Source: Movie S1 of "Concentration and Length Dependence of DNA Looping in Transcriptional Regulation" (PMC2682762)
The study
The authors use the tethered-particle method in vitro, with no cells, to study DNA looping by the E. coli Lac repressor. One DNA molecule carrying two repressor binding sites (operators) links a 490 nm bead to a glass coverslip. The bead jiggles by Brownian motion; how far it wanders reports the effective length of the tether. They vary repressor concentration and operator spacing.

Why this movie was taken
It illustrates how microscope images of a bead become the traces used for measurement. Below is a bead image; the paper records beads by DIC microscopy at 30 frames per second. Above is a plot of R_RMS (nm), the smoothed root-mean-square bead excursion (Gaussian filter, about 4 s), against time, about 0 to 1700 s. The dashed vertical line presumably marks the time of the image shown. The movie's DNA construct and repressor concentration are not stated (the related figure uses 305 bp spacing, 100 pM). The gaps and vertical bars in the trace are not explained. No image scale bar is visible.

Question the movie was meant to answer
How does the bead's visible motion relate to the plotted RMS trace over time?

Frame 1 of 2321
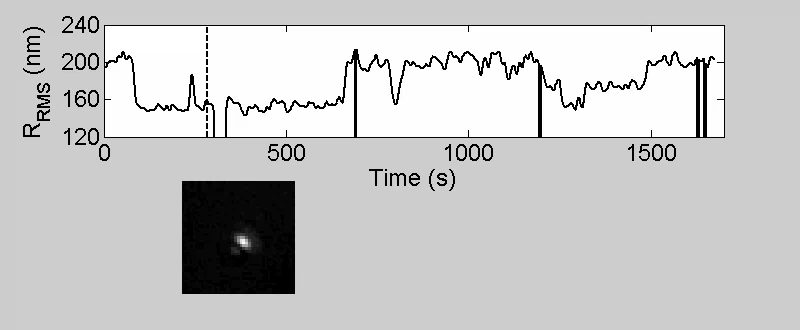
A single DNA molecule anchors a 490 nm bead to glass, and Lac repressor in solution can shorten that anchor by looping it. The repressor is a tetramer built as two dimers, each able to grip one operator. When one tetramer holds both operators, the DNA between them is taken out of the tether as a loop. Thermal collisions keep the bead moving, and the DNA sets how far it can wander, so R_RMS reports effective tether length. In E. coli, such looping strengthens repression of the lac genes; here, DNA and protein act without the cell, and the question is how long each configuration lasts.

At the marked time, near 280 s, the tether is most likely looped: R_RMS is about 155 nm, against about 200 nm at the start, presumably the unlooped level. The DNA shortened near 90 s, and a brief rise to about 187 nm near 240 s may be a short-lived loop opening blunted by the 4 s filter. Later stretches near 200 nm suggest the loop is reversible, and one near 175 nm may be a second loop geometry. The bead image alone cannot reveal the state, since one position says nothing about the range; drops to the axis are unexplained and cannot be read as tether lengths.

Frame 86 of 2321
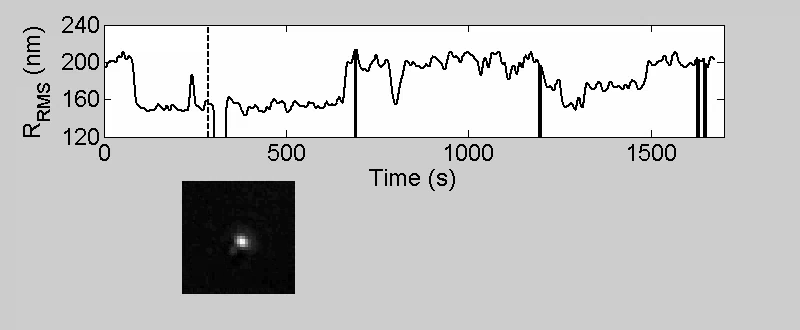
The repressor most likely still holds the loop closed, and the bead goes on exploring the small space the shortened DNA allows. The time marker advances only a few seconds and R_RMS stays near 155 nm. Over these roughly 3 s the bead crosses back and forth through its range many times and happens to finish close to where it began. It shows no steady drift, as expected for thermal motion around a fixed anchor. These shifts are not looping or unlooping events.

Two timescales explain why the method works. In similar tethered-bead experiments, a bead this size crosses its range in a fraction of a second, slowed by water drag and pulled back by the DNA's entropic elasticity. The loop, by contrast, seems to last from tens of seconds to minutes in this trace. A filter of about 4 s can therefore average many bead positions within one DNA state, though it would blur or hide a much briefer opening.

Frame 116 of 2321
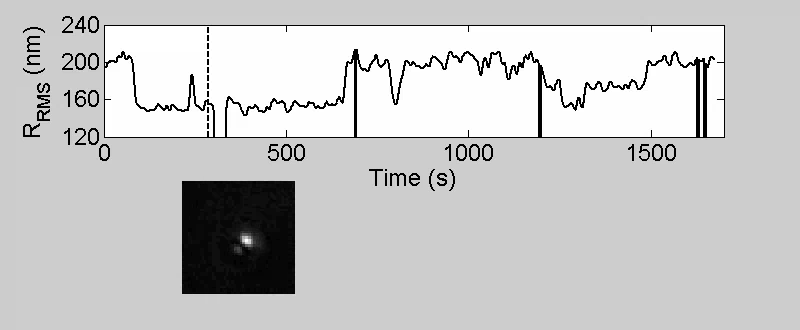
The tether shows no change of state: the repressor probably still holds the loop, with R_RMS near 155 nm and the marker barely advancing. Within about 1 s the bead sweeps across much of its range and back, more than twice R_RMS from one side to the other, without a lasting drift. Such a wide, quickly reversed swing is what a free bead on shortened DNA should make as the tether keeps pulling it back toward its anchor.

The dimmer lobe beside the bead strengthens and fades between frames. The tether also lets the bead move toward and away from the glass, so focus changes may contribute, though DIC contrast and pixel sampling could do the same. R_RMS is normally computed from in-plane positions, so such flicker says nothing about looping.

The roughly 45 nm drop on looping is not the length of DNA removed. If this construct has the 305 bp spacing, about 100 nm of contour lies between the operators; flexible DNA is rarely stretched out, so bead excursion falls by less.

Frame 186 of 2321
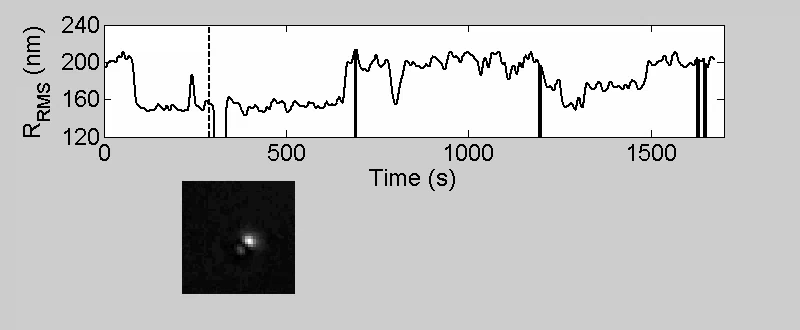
The loop most likely stays closed. R_RMS remains in the mid-150s as the marker creeps toward the gap near 300 s. In a little over 2 s the bead crosses its range several times, from one edge to the other, and ends near the side where it began. Reversals like these fit random thermal kicks opposed by the DNA's entropic pull, and need no change in the repressor's grip. A few positions cannot define the excursion range, so the state assignment still rests on the averaged trace.

A closed loop probably lasts because the repressor has two binding heads. If one head lets go, the other can keep the protein on the DNA, and the freed operator stays close enough to be recaptured. Reopening can be followed by quick reclosure, which may be what the brief rise near 240 s records. Head-by-head binding is invisible here: with the loop open, R_RMS would not readily distinguish empty operators from operators each holding a separate repressor.

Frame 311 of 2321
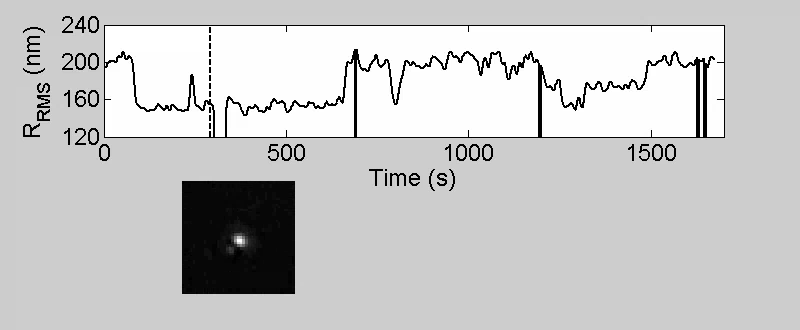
The repressor probably still bridges both operators, since R_RMS stays in the mid-to-upper 150s, well below the presumed unlooped level of about 200 nm. The bead keeps crossing its range with frequent reversals and never settles at one position. This is what thermal kicks on a short DNA tether should produce; a steady displacement would instead suggest drift or a moving anchor.

The slight rise in R_RMS around the marker probably does not record partial loop opening. It is only a few nanometres, like the other ripples along this plateau, and much smaller than the jump near 240 s. If the images play at the 30 per second used for recording, this interval lasts about 4 s, roughly one filter width. Only a limited number of independent excursions fit into that time, so the estimated range should fluctuate even when the DNA–repressor complex is unchanged.

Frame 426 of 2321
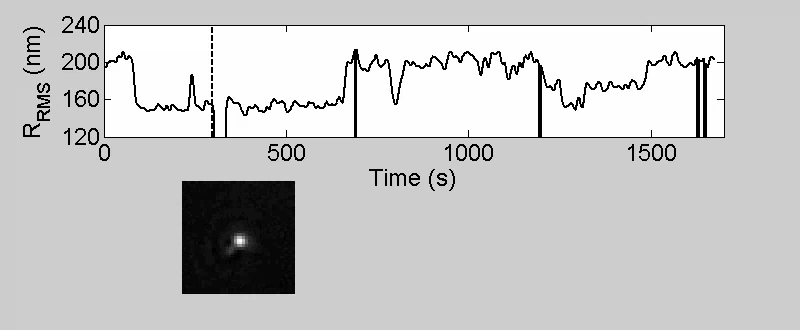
The DNA tether most likely remains looped, with R_RMS still in the mid-150s as the marker nears the gap, which now begins only about 5 s ahead. The bead crosses back and forth through its range and ends close to where it began. This continued motion argues against the bead having stuck to the glass, which would also lower R_RMS but by freezing the bead rather than shortening its DNA.

The coming drop to the axis is too abrupt and deep to be another loop state, and probably marks data left out of the analysis. The trace resumes about 30 s later at nearly the same level, so the simplest reading is that one repressor kept the loop closed throughout. However, the brief rise near 240 s was shorter than this gap, so an opening and reclosure could be hidden there. The loop's lifetime therefore cannot be counted straight across it.

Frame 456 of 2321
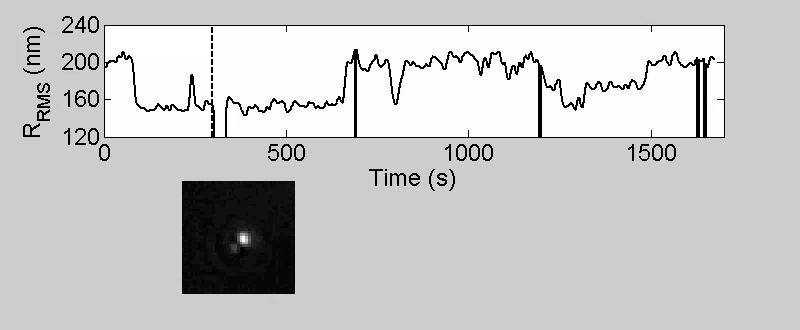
The DNA tether shows no change of state. The repressor probably still bridges both operators, with R_RMS in the mid-150s and the marker advancing only about 1 s, still several seconds short of the gap. The bead reverses several times, covering up to about twice R_RMS from side to side, and ends displaced from where it began. That offset is no larger than its earlier excursions, so it is best read as another thermal displacement within the same tether range. The bead is still moving, so nothing yet shows why the analysis drops out just ahead.

A closed loop also limits what the surrounding repressor can do. While one tetramer occupies both operators, another cannot bind either site. If one head releases, recapture of the freed operator competes with binding by a second repressor from solution, which would block reclosure. More free repressor should favour that blocked, unlooped state, a competition central to the study's concentration dependence but not visible in this interval.

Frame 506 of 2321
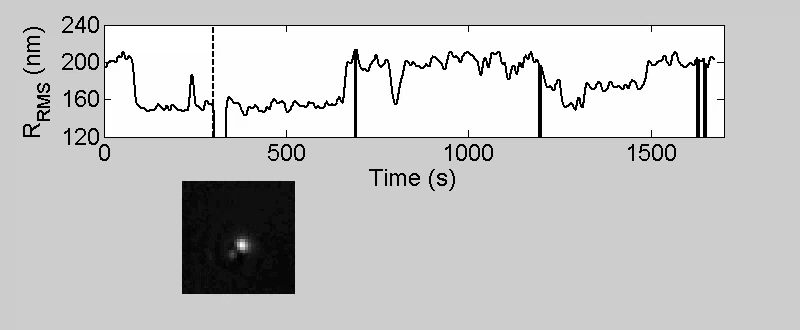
The DNA most likely remains looped, with R_RMS in the mid-150s and the marker a few seconds from the gap. The bead crosses its range repeatedly, then swings out in the last images and ends near one edge, roughly 1.4 times R_RMS from its average position. A looped tether still permits occasional wide excursions, because looping narrows the spread of bead positions without imposing a fixed boundary. This swing alone is therefore no evidence of opening, but whether the bead returns would help distinguish a thermal excursion from a shifted anchor or drift.

The repressor's hold also has to pay for bent DNA. Double-stranded DNA has a persistence length of about 50 nm, so a 305 bp loop, if that is the spacing here, spans roughly two persistence lengths. Repressor–operator binding must offset that bending cost and the lost freedom of the DNA.

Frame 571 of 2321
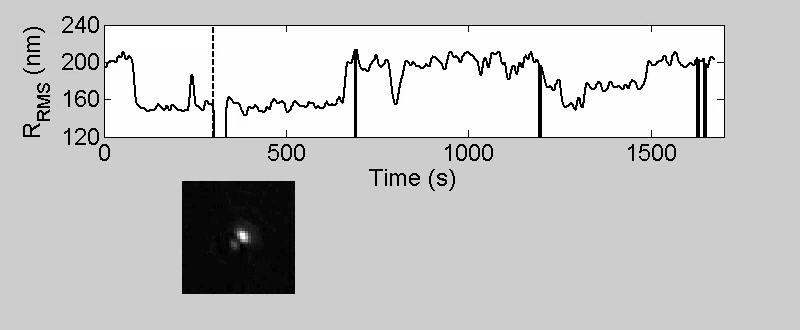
The bead's return answers the question left by its last wide swing: that was probably a thermal excursion on an intact, looped tether, not a shifted anchor or steady drift. The bead moves back, swings out again to about the same side, then returns and ends well away from where this interval began. R_RMS remains in the mid-150s with the marker at the gap's edge, so the repressor probably still holds both operators.

The movie's pace fits recording speed: the marker has covered roughly 20 s in 570 frames, so this interval lasts about 2 s. The bead crosses much of its range within a few tenths of a second. A rough estimate from water drag and the weak elasticity implied by R_RMS gives a relaxation time of tens of milliseconds. The bead therefore loses memory of its position long before the loop would usually open, and the gap ahead remains unexplained by its motion.

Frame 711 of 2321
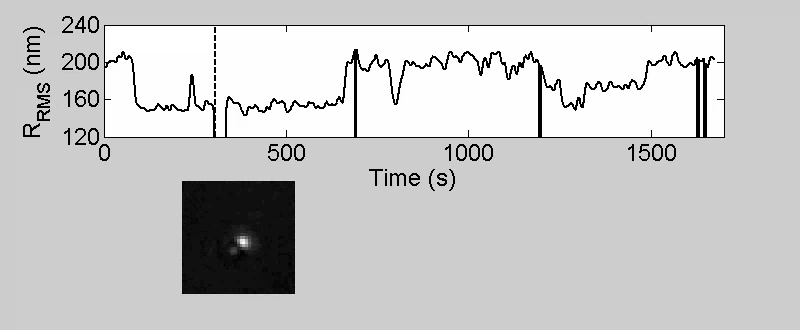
The bead keeps wandering on its DNA tether as the marker crosses into the gap, just past 300 s, so the trace no longer reports the tether's state. Looping remains the best reading, because R_RMS was near 155 nm just before and resumes only slightly higher about 30 s later. The bead reverses repeatedly and ends close to the middle of its range. It shows no escape, freezing or steady displacement, so the DNA still appears anchored and free to move.

The bead is still imaged while R_RMS is missing, which supports the view that the drop is a break in the analysis and not a collapse of the tether. Why these data were left out is still unclear. If the loop opened here, the bead's spread should widen by about 30%. Over this interval, mostly inside the gap, it stays within about 15% of its earlier value, which argues for a loop that is still closed.

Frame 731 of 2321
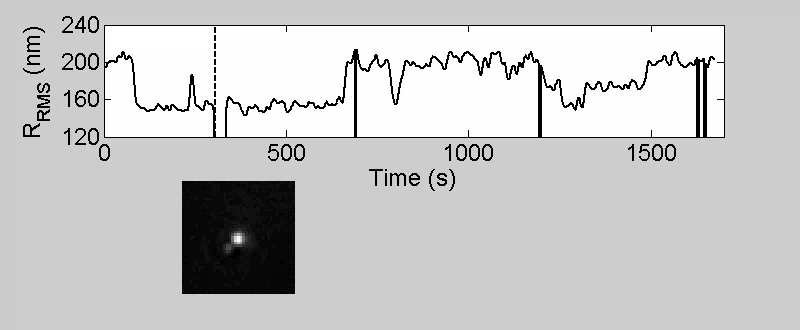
The tether shows no visible change of state. With R_RMS still missing in the gap just past 300 s, a repressor-held loop remains only the likeliest guess. The bead sweeps nearly its whole range and back within about a third of a second, then ends displaced by more than R_RMS from where this interval began, about as far out as its widest earlier excursions at the extreme. At 30 images per second this takes about 0.7 s, too short to estimate the excursion range and so too short to tell looped from unlooped DNA. The rapid reversals do argue that the DNA is still attached and the bead has not stuck to the glass.

In similar experiments, artefacts include beads that stick transiently and free beads that cross the tracking window (PMC4176382). Neither is seen here: the bead stays mobile and no second bead enters the image. These frames cover only the start of a roughly 30 s gap, however, so the cause could lie later or in tracking itself.

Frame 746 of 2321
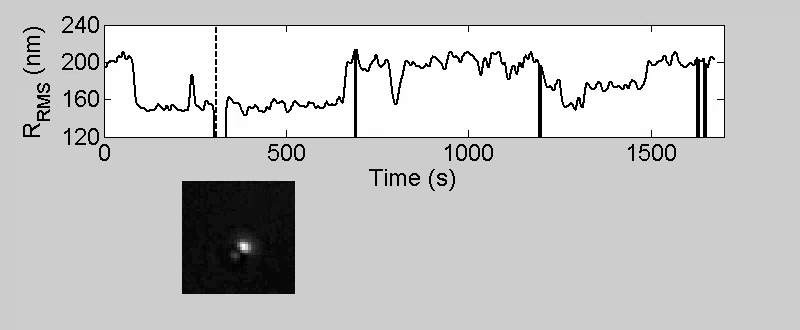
The DNA still tethers a mobile bead, but whether the repressor holds the loop closed cannot be read inside the gap; a closed loop remains only the likeliest guess. The bead makes a small move one way, then reverses and travels mostly in the opposite direction, ending clearly displaced from its start, all in about 0.5 s at recording speed. A run like this is probably a thermal excursion, although its return is not yet seen, so a brief drift or a moving anchor cannot be excluded.

Nor would one wide swing reveal an open loop. If bead positions are roughly Gaussian, displacements beyond 200 nm from the anchor should occur about 19% of the time when R_RMS is 155 nm and 37% when it is 200 nm. Looping changes how often the bead goes far, so telling the states apart takes many independent positions.

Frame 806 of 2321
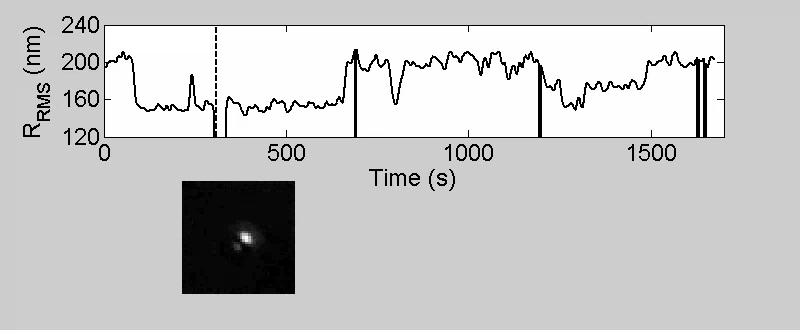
The DNA tether probably pulled the bead back from the run left open in the last note. The bead reverses within the first third of a second, so that run is better read as a thermal excursion than as drift or a moving anchor. It then comes partway back, swings away again, returns close to its starting position and ends between those extremes, all in about 2 s at recording speed. The bead is therefore still mobile and anchored. R_RMS is still missing in the gap, so a repressor-held loop remains an inference from the trace on either side and from the bead's unwidened spread as the gap opened.

The loop's stability here need not match that in a cell. In E. coli, the auxiliary lac operators lie 92 and 401 bp from the main one, and DNA-bending proteins such as HU, along with supercoiling, help the repressor bridge them. In this purified system, the repressor probably has to rely on thermal bending of relaxed DNA to bring its operators together.

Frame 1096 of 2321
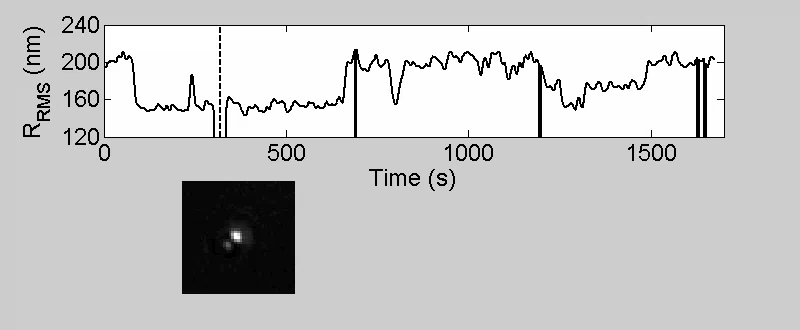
The bead sticks to the glass, so its position no longer reports the DNA's length. It roams its usual range for about 4 s, then stops within about 0.1 s, near 311 s, and holds one place for the remaining 6 s. Its residual scatter is about one-ninth of its free spread, much of which may be measurement noise. Its dimmer lobe also keeps a nearly constant appearance, as expected if its height is fixed too. The bead stopped near the edge of its range, about 1.5 times R_RMS from its average position, so adhesion probably caught it during an ordinary wide excursion.

This gives the gap a likely cause in place of a tracking fault, although the excluded stretch starts about 10 s before the bead stops. Until then its spread fits looped DNA. Sticking is probably nonspecific adhesion, unrelated to repressor binding. The repressor could keep or lose its grip while the bead is held. When R_RMS resumes near 160 nm, the bead must have regained mobility.

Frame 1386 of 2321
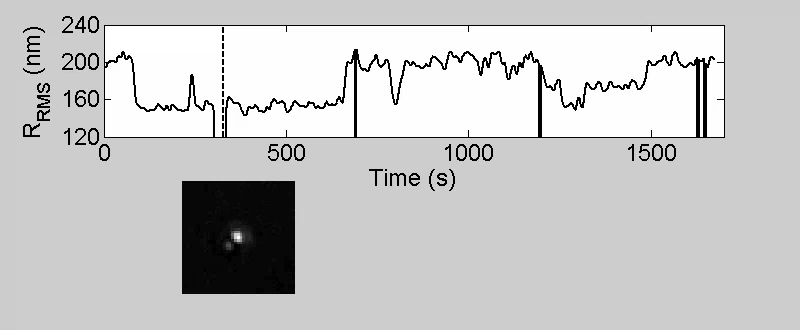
The bead is still stuck to the glass, so the DNA's looping state stays unreadable. Across about 10 s at recording speed, its positions nearly coincide, and its dimmer lobe keeps almost the same appearance. A tethered bead relaxing in tens of milliseconds would have scattered widely, so this strengthens the adhesion reading. The residual scatter does not grow during the interval, so the contact shows no sign of gradual loosening.

Behind the stuck bead, the repressor and DNA may still be active. The bead now fixes one end of the DNA, and it is held well out from the centre of its usual range, roughly 1.5 times R_RMS. The tether is therefore probably more extended than usual, and any tension would be expected to disfavour loop formation, although the force is unknown because it depends on where the DNA joins the bead. A loop already closed could also survive. Averaging these fixed positions would give a falsely small excursion, a good reason to exclude them.

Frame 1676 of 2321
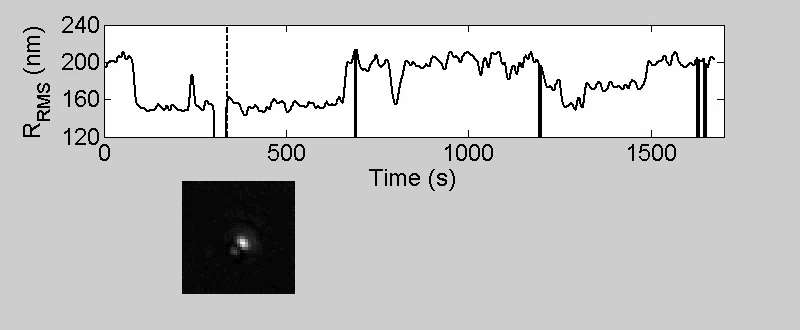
The bead comes free of the glass, so its motion can report the DNA's length again. It holds one place for about 8.5 s more, then leaves it within about 0.3 s, near 335 s. Over the last second it scatters to well-separated positions, so it has not simply stuck elsewhere. The contact shows no gradual loosening beforehand, so the release looks abrupt, as if the last weak contact broke under thermal kicks. R_RMS returns to the plot at almost the same time, near 160 nm, which requires a mobile bead.

That level, close to the one before the gap, suggests the same anchored DNA is again, or still, looped. Adhesion lasted about 24 s, and the repressor could have let go and rebound unseen. The gap therefore probably reflects the bead's surface chemistry, and the looping lifetime across it remains uncertain.

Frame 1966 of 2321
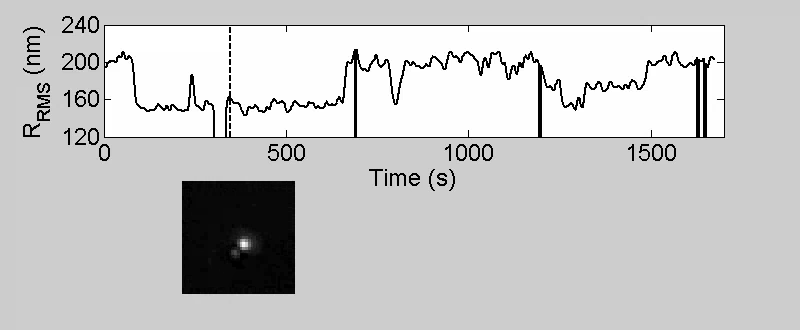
The bead is free again, so the DNA tether once more limits its motion and can report looping. Over about 10 s at recording speed, the bead scatters in all directions with frequent wide reversals, and its spread is within about 20% of that before the gap. It moves around nearly the same centre as before, so it is back on its original anchor and has not re-stuck elsewhere.

R_RMS around the marker is near 160 nm, so the repressor most likely bridges both operators. The few extra nanometres need no new loop geometry: little usable data precedes this stretch, and the trace soon settles toward 150 nm. Recovery of the earlier level also suggests that sticking did not damage the DNA or its attachments.

The same loop may well have survived the gap. The longer open stretches in this trace last from tens of seconds to minutes, so opening and reclosing within about 30 s would be a rather quick round trip. The possible brief opening near 240 s shows why it cannot be excluded.

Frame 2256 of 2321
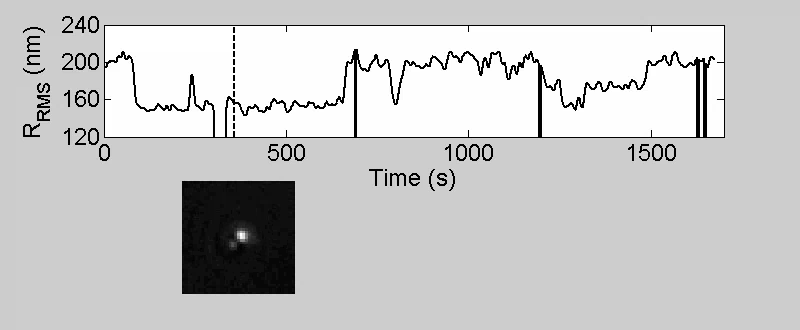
The DNA tether shows no change of state: the repressor most likely still bridges both operators, with R_RMS in the upper 150s as the marker reaches about 355 s. Over about 10 s the bead keeps crossing its range with frequent reversals, much as it did before it stuck. It has not re-stuck, which strengthens the reading of true release.

The trace ahead suggests this loop lasts until about 650 s, roughly 300 s after the gap, although openings much shorter than the 4 s filter could be missed. The later stretch bears on the possible second geometry: between about 1200 and 1500 s, R_RMS moves from about 175 to 150 nm and back to 175 without an evident pause near 200 nm. Other work on Lac repressor also finds two looped levels, attributed to different operator orientations or repressor shapes, and direct switching between them has been reported for 138 and 285 bp loops (PMC4176382). Here the repressor may change shape while holding both operators, or one head may release and rebind too quickly to resolve.

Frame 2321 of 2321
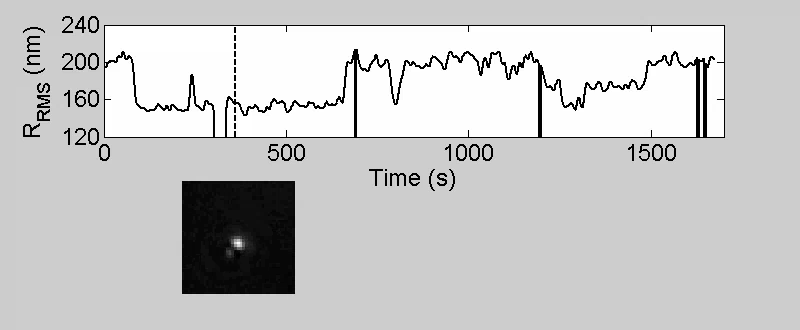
The DNA most likely remains looped as the movie ends, with R_RMS in the mid-to-upper 150s near 358 s. Over about 2 s the bead crosses its range several times without pausing, so it is still mobile and tethered. The marker has covered nearly 80 s in 2321 frames, which confirms playback close to 30 images per second.

The images caught the bead sticking and then moving freely again, but no clear loop opening or closure. Those changes appear only in the trace, because each R_RMS value pools many positions. Over the whole trace this DNA spends very roughly half its time in the lower levels, so looped and unlooped states have similar free energies under these conditions. Such a balance would let modest changes in repressor concentration or operator spacing shift it, but one molecule with so few transitions gives only a rough estimate.

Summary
A single DNA molecule tethers the bead to glass, and Lac repressor can shorten this tether by gripping both operators. Thermal collisions move the bead while the DNA limits its range, so R_RMS reports effective tether length, not instantaneous position. The images cover about 280–357 s. From 280 to 300 s the bead wandered with R_RMS near 155 nm, most likely on looped DNA. R_RMS is missing from about 300 to 333 s. The bead still moved for about the first 10 s of this gap, with a spread that fits looped DNA. It then stopped abruptly near 311 s, toward the edge of its range, and held one place for about 24 s, stuck to glass. It came free abruptly near 335 s and moved with R_RMS near 160 nm, so the DNA was probably again, or still, looped. No clear loop opening or closure occurred in the images. The wider trace suggests looping near 90 s, opening near 650 s, a shortened state from about 1200 to 1500 s, then reopening.

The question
The movie answers partly. Each bead image supplies one position, and R_RMS summarises the spread of many over about 4 s. Frames 1–571 show this: the bead crosses its whole range within tenths of a second while R_RMS stays near 155 nm, so single displacements are not looping events. Frames 925–1641 add a useful contrast, because the bead's scatter falls to about one-ninth of its free value while R_RMS is missing, and R_RMS returns at almost the moment the bead is released. After release the spread is within about 20% of that before the gap, and the trace likewise recovers to nearly its earlier level. The marker advances at recording speed, which supports direct correspondence. However, the images show only one tether level, so they never show how looped and unlooped motion differ; that comparison rests on the trace.

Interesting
First, the bead stuck for about 24 s and released abruptly, although the trace dropped out about 10 s before sticking began. Confidence is high for sticking and low for why exclusion began early. A fixed offset between images and trace cannot explain it, because the gap is longer than the sticking. Varying surface passivation and testing repressor-free tethers would show whether adhesion is nonspecific; the analysis record would show how the excluded window was chosen.

Second, shortened DNA occupies levels near 150 and 175 nm, and between 1200 and 1500 s it moves between them without an evident pause near 200 nm. The repressor may change loop geometry while holding both operators, as other work suggests (PMC2553838), but quick release and recapture could look the same. Confidence is moderate. Faster tracking and repressors with restricted flexibility would help.

Third, a brief rise near 240 s and dip near 800 s interrupt much longer states. They may be short-lived opening and closure, but the dip could also be transient sticking. Confidence is low. Dwell times from many tethers, single-operator controls and checks of motion symmetry would test this.

